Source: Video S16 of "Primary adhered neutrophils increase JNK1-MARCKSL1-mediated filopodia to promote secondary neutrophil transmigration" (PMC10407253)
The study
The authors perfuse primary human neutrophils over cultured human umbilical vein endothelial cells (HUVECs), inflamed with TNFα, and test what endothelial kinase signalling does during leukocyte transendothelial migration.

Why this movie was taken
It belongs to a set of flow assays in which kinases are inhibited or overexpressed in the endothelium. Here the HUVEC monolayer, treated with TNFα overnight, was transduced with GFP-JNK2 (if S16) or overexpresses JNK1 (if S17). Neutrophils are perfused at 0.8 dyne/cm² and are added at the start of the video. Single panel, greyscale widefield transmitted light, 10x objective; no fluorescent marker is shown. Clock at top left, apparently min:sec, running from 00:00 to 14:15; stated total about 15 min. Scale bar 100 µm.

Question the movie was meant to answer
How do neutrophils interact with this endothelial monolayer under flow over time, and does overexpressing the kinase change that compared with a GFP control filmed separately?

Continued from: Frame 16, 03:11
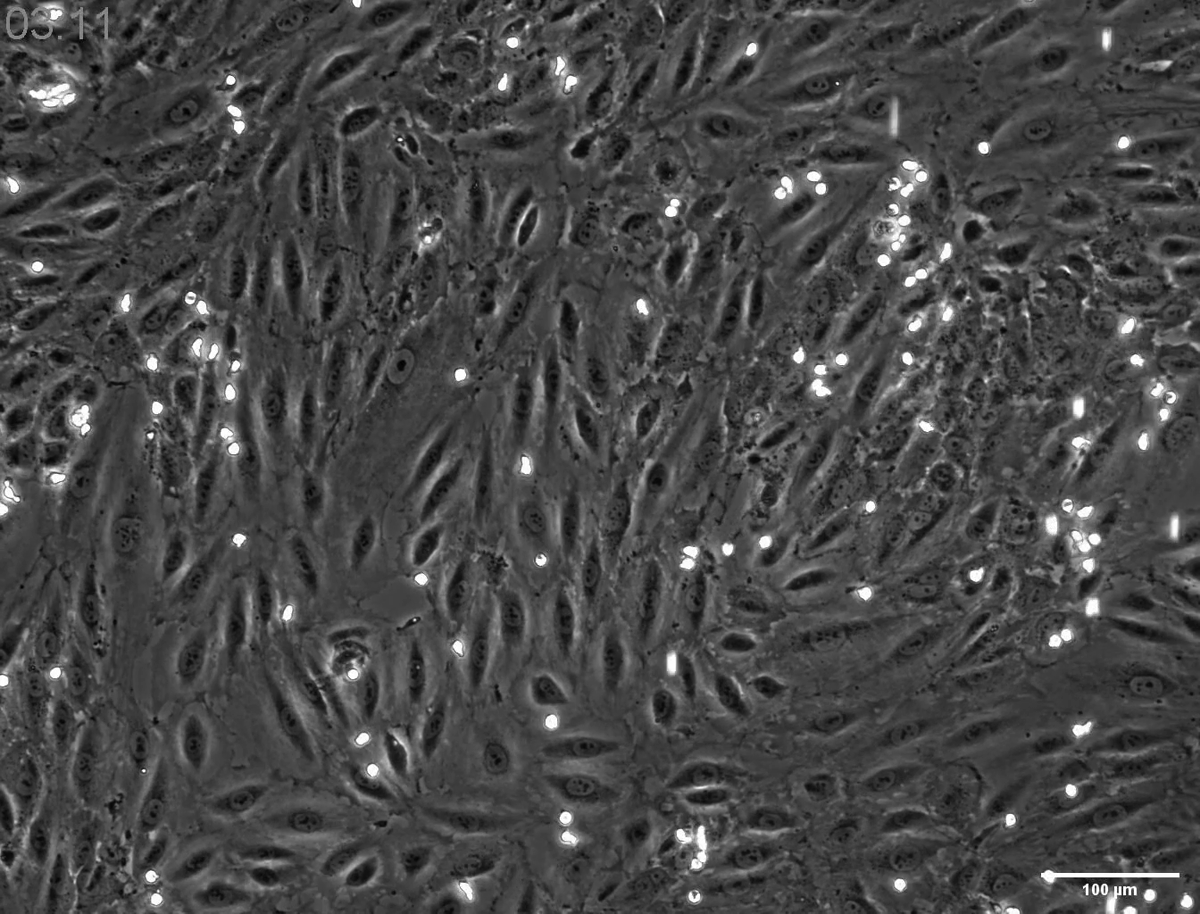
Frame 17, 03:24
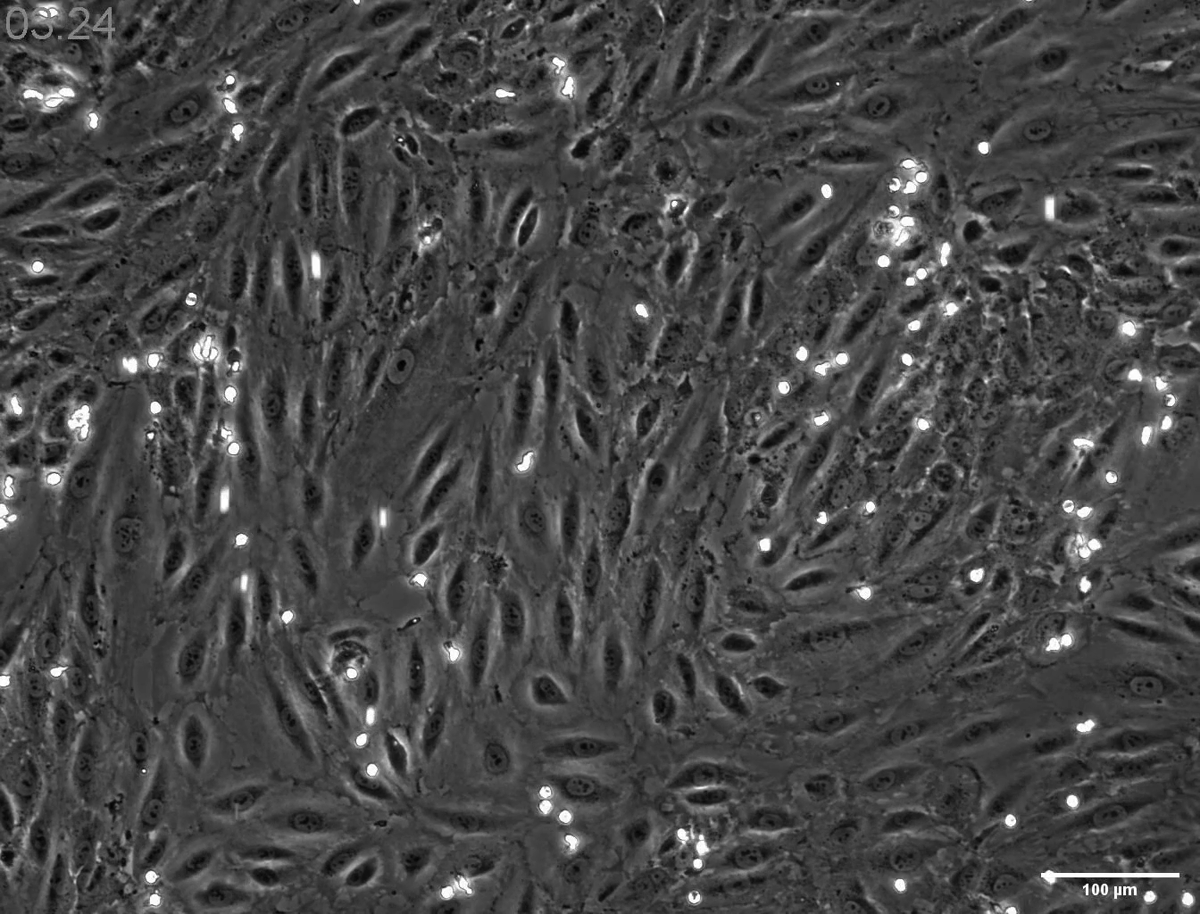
The first neutrophils now look partway through the inflamed HUVECs, while capture and release stay close to balance. In a small crowded strip upstream of the open centre, two bright cells at 03:11 become one irregular body that is mostly dark and lobed, with a bright spot left. In a second crowded patch, across the open area from the granular body, two held neutrophils also gain dark lobes beside a bright part. A leading part beneath the sheet would look like this, but thin spreading on top remains possible, and none is wholly dark yet.

Held, bright cells slip to roughly 100, and turnover is high: a loose group of four near the column beside the granular body drops to one, and two isolated cells also go. Clustering may help capture, but it does not guarantee retention. Each cell probably still has to mature its own β2-integrin bonds before shear removes it. The column itself largely holds, and short streaks show that rolling cells still arrive.

One isolated neutrophil stretches into an S-shape and another lengthens sideways, across the flow. Shear alone would not favour that direction, so actin-driven polarisation is the likelier cause. No HUVEC gaps open where these cells change.

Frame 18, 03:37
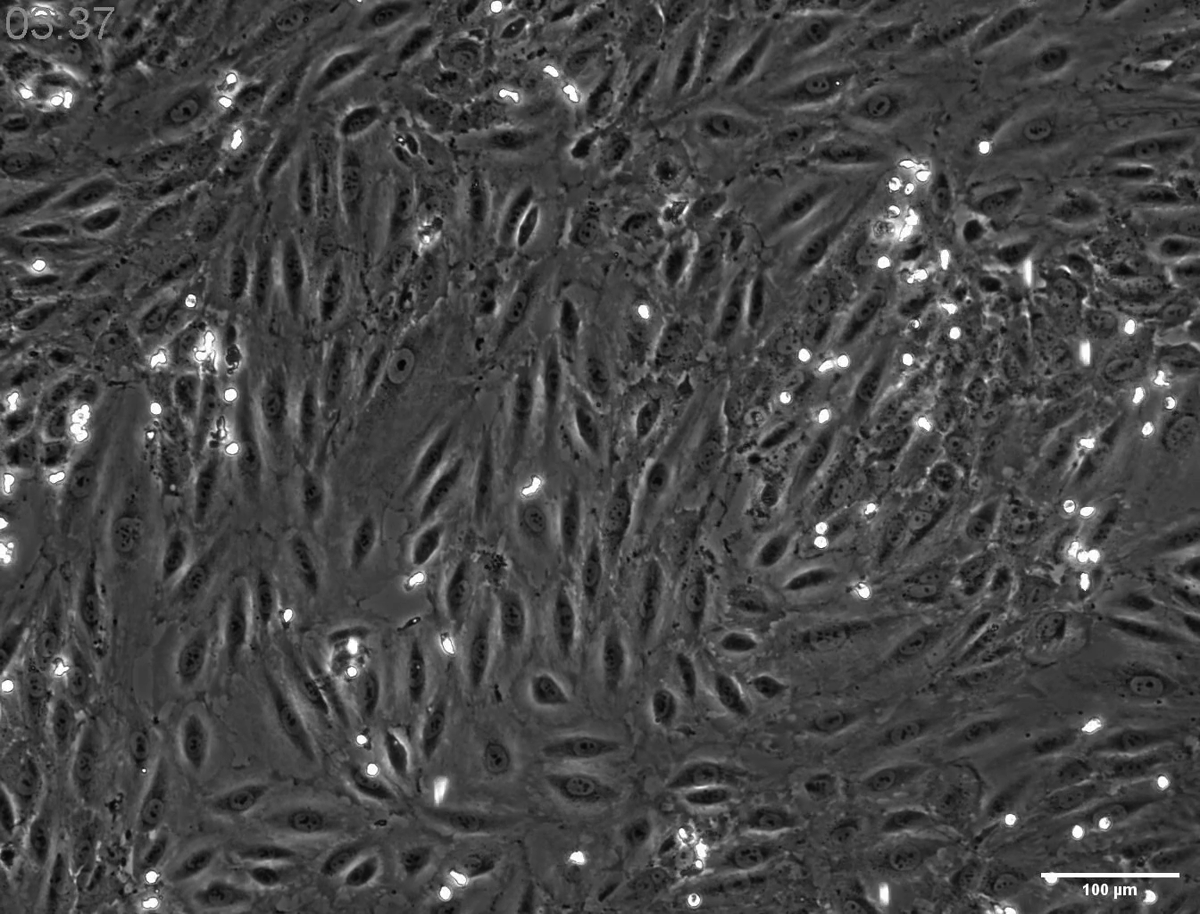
The neutrophils that had begun to go dark now look largely through the HUVECs. In the second crowded patch, across the open area from the granular body, an irregular neutrophil that kept a bright part at 03:24 turns into a flattened, dark, lobed body with a few bright edges. A neighbour just upstream, already partly dark at 03:24, becomes almost wholly dark, and the body in the crowded strip upstream of the open centre also darkens. All change in place between cells that stay bright and round, so focus and release by the flow are unlikely causes. β2 integrin–ICAM-1 signalling probably helps leading protrusions squeeze under the sheet; in other HUVEC work, neutrophils slip beneath an endothelial membrane flap at the junction (PMC8437435). Thin spreading on top could look similar until these cells are seen crawling below, and the route is unresolved here.

Elsewhere release outpaces capture. Bright, held cells fall from about 100 to roughly 85–90, and a loose group of four dwindles to one displaced cell, although streaks show continued delivery. The S-shaped neutrophil now appears as an elongated cell about 20 µm downstream, too fast for ordinary crawling, so it slid or was replaced. No gap opens where neutrophils go dark.

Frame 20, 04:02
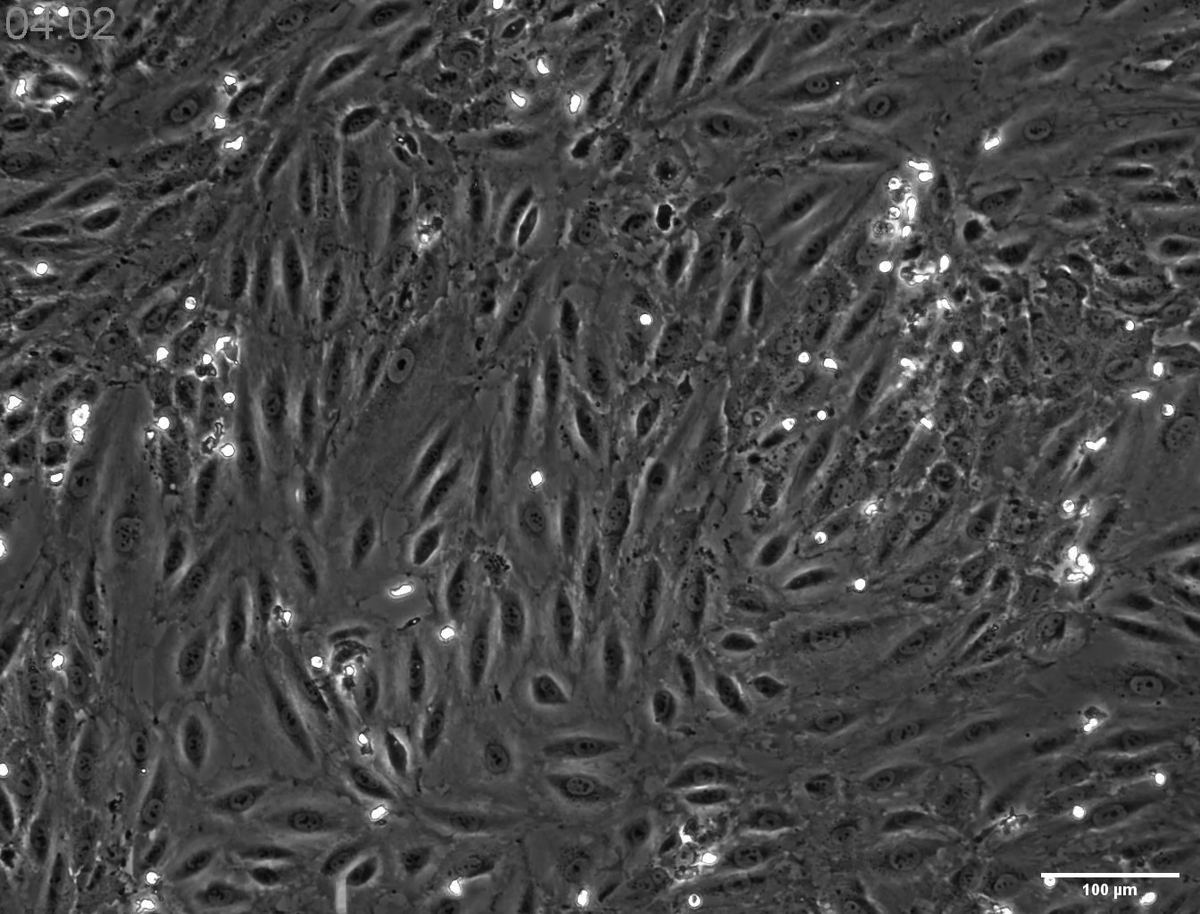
The neutrophils that held on have moved on to crawling, and more are starting to cross. One elongated cell creeps about 13 µm across the flow, and three near neighbours shift in different directions. Shear would push them all downstream, so actin-driven, integrin-based crawling is the likelier cause. The elongated cell lies over the smooth, sharply edged patch in the open centre, now about 50 µm long. It may therefore be crawling on exposed substrate or a thin lamella, where it could not show an ordinary crossing. Polarity is still labile: the cell that replaced or followed the S-shaped one rounds up almost in place.

The lobed, dark neutrophil in the second crowded patch stays dark and keeps changing shape, which strengthens the case that it is crossing. At least two others now have a bright part joined to a dark lobe, as expected of cells partly above and partly below the sheet. Elsewhere a bright cell becomes a pale, granular patch. In the crowded strip upstream of the open centre, the body that had been turning dark becomes compact and intensely dark; it grew out of held, bright neutrophils, so it is probably a neutrophil rather than a hole.

Bright cells fall to roughly 70–80. Crossing accounts for some of this, but the isolated cells that vanish without a dark remnant probably detached.

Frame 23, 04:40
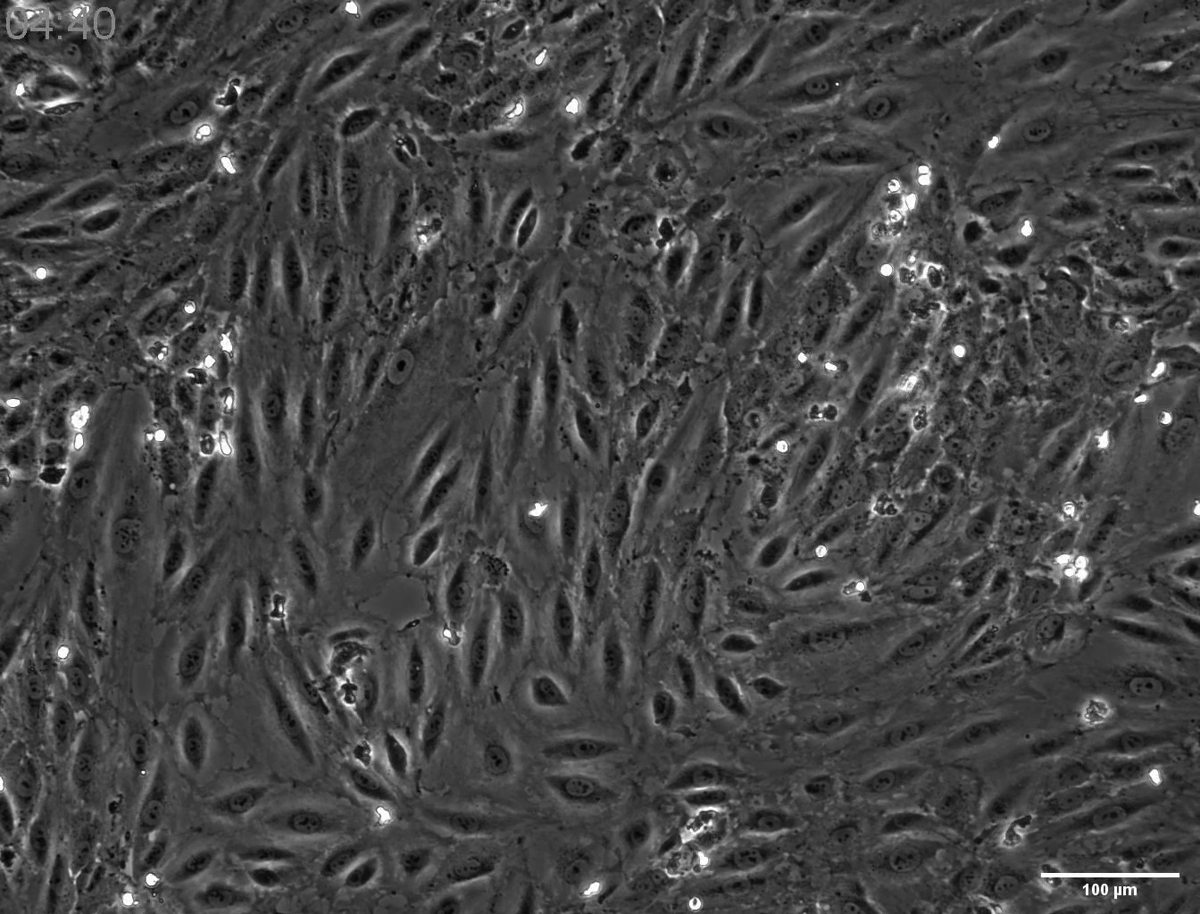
Transmigration now spreads across the endothelium. Beside the crowded patch, a round, bright neutrophil grows dark lobes around a bright core and, within about 25 s, is two dark lobes with only a bright speck left. This is the clearest crossing so far: the leading parts probably slip beneath the HUVECs first, with the remaining body squeezed through after them. At least six others turn dark and lobed nearly in place, in the crowded areas and in sparser ones. Another becomes a thin granular disc about 20 µm across, spread above or below the sheet.

The intensely dark body seen at 04:02 changes shape and breaks into lobes, as a motile neutrophil would.

Bright cells drop to about 50, through both crossing and loss. The elongated crawler vanished by 04:15 without a dark remnant, so it probably detached, although it was already migrating; it lay over the smooth patch, where there may have been no HUVEC to hold it or to cross. Few streaks remain, so arrivals have dwindled. No persistent HUVEC gaps are evident where cells crossed.

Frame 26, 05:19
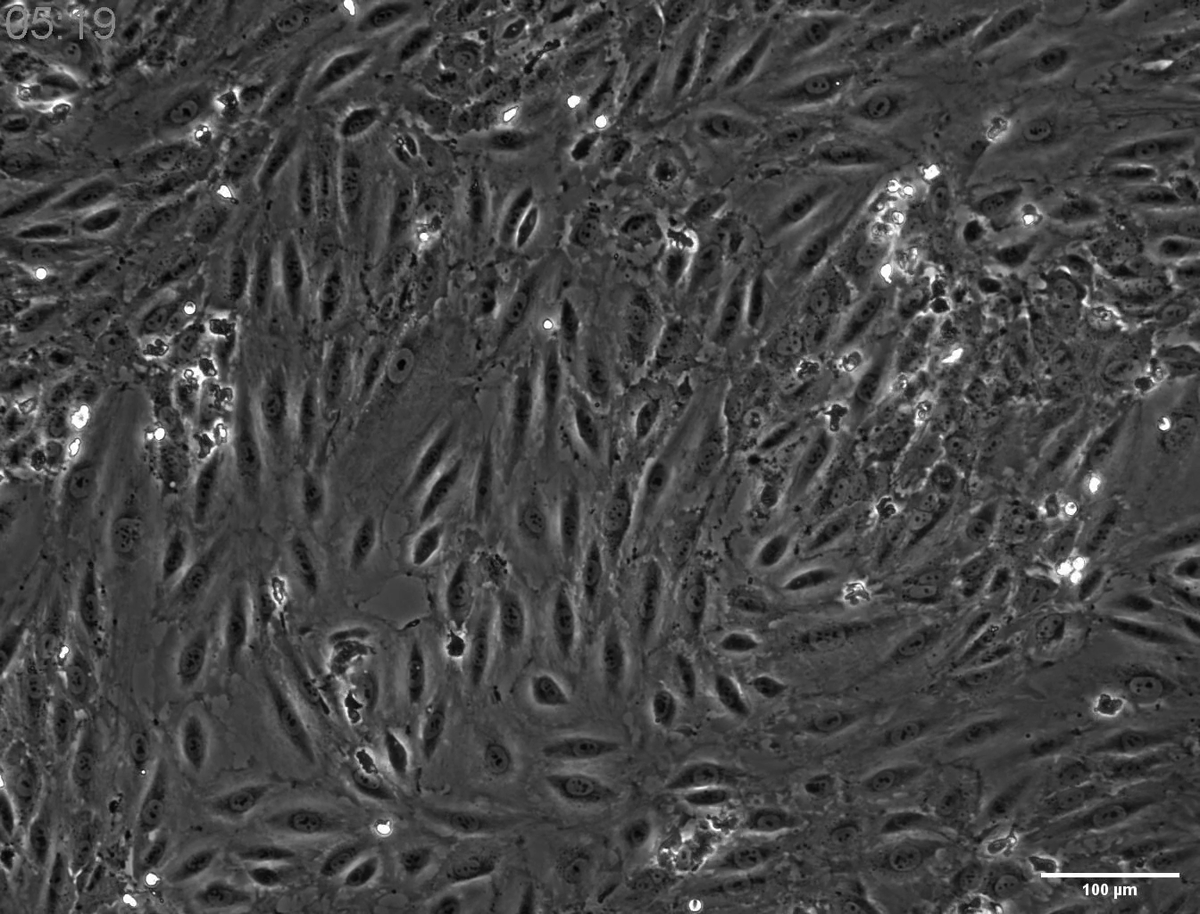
Crossing is now taking over from capture: neutrophils that held on are slipping beneath the HUVECs while the bright, surface population falls from about 50 to roughly 30–35. In the crowded area, two neighbouring bright cells turn into dark, lobed bodies within 26 s and stay dark. The granular disc of 04:40 also becomes a dark, lobed cell, so it was probably spread on top then, with β2-integrin adhesion flattening it before it crossed.

A two-lobed, dark neutrophil changes outline and shifts about 10 µm, which supports active crawling beneath the sheet, probably driven by actin. Another cell, still bright, advances about 30 µm downstream in 39 s, fast for crawling alone, so shear probably helps it slide.

At least four isolated bright cells disappear without a dark remnant and probably detached. Few arrive, although one new cell lands and holds for 13 s. The HUVECs show no new gaps where cells cross, consistent with openings that are brief or tightly fitted around each neutrophil.

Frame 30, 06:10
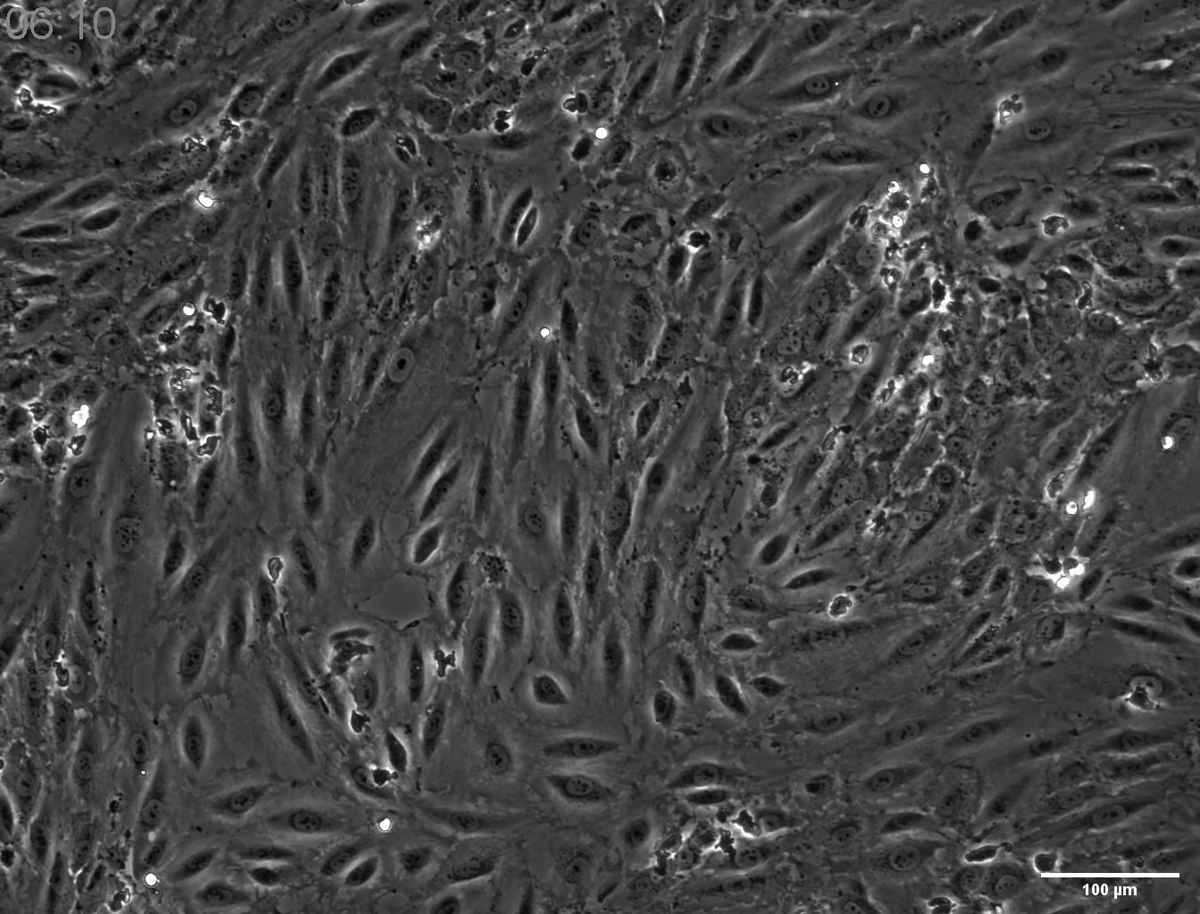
The neutrophils are now mostly crossing or already crawling beneath the HUVECs, as the bright surface population falls from about 30–35 to roughly 20–25 with hardly any arrivals. Two bright neutrophils near the upper edge become dark, lobed bodies close to where they were held. Near the crowded area, another goes from bright, to half dark and half bright, to flattened and dark while moving about 20 µm. That sequence fits gradual passage through the sheet, leading part first.

Already-dark cells keep moving: one advances roughly 15–20 µm and narrows alongside a HUVEC, perhaps squeezing through the confined space below it. Progress is not uniform. One neutrophil stretches out a tail, then pulls it in and rounds up with a bright rim, probably still above or only partly through. The tight cluster of three develops dark lobes, yet several isolated cells stay round and bright, so readiness to cross varies between cells or sites.

A few bright cells vanish without an obvious dark remnant and probably detached. No lasting gaps appear where neutrophils crossed.

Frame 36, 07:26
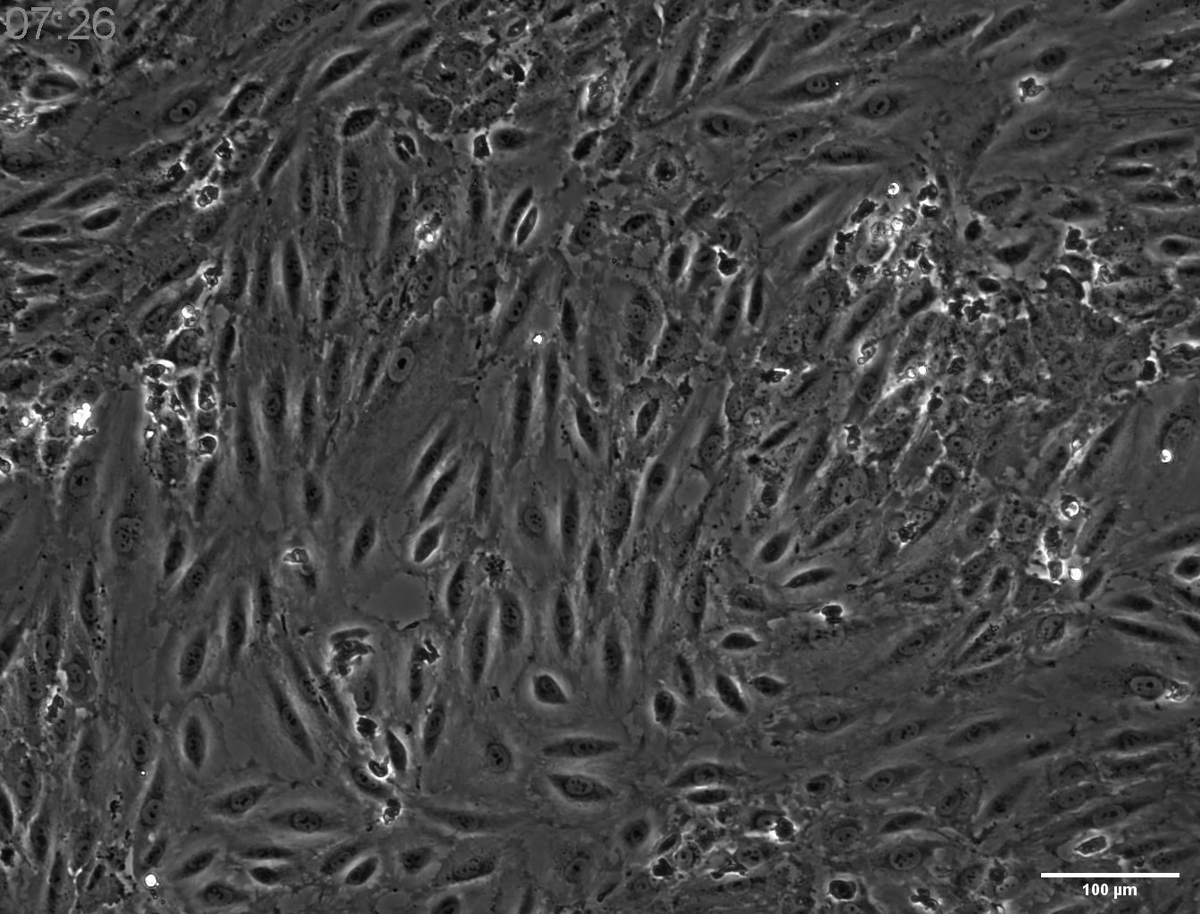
The inflamed HUVECs now have most of the retained neutrophils crossing or already beneath them, and fully bright, rounded cells on top fall from about 20–25 to roughly 10, with almost no new arrivals. Beside the crowded patch, the neutrophil that had just flattened and gone dark stretches out a thin tail, then gathers into a lobed body about 15–20 µm away, as a cell crawling in a confined space would.

A neutrophil in the sparser area shows that crossing is not a one-way change in appearance. It goes from bright-ringed to half dark to compact and dark between 06:23 and 06:48, a dark lobe leading, but is pale again by 07:14 almost in place. It may have entered and partly withdrawn, or simply flattened and rounded up on one side of the sheet. Others flatten or dim near where they were held, so they may be spreading or partway through.

One still partly bright neutrophil moves about 20–25 µm, partly against the flow direction inferred from earlier slides. Shear cannot explain that, so actin-driven migration probably does; in other HUVEC and related endothelial work, crawling upstream needs endothelial ICAM-2 (PMC10503216).

Two isolated neutrophils remain round and bright for the whole interval; they may be poorly activated, or sit where adhesion or exit signals are weak. No persistent gaps appear where neutrophils crossed, so the endothelium probably keeps each opening brief or tight.

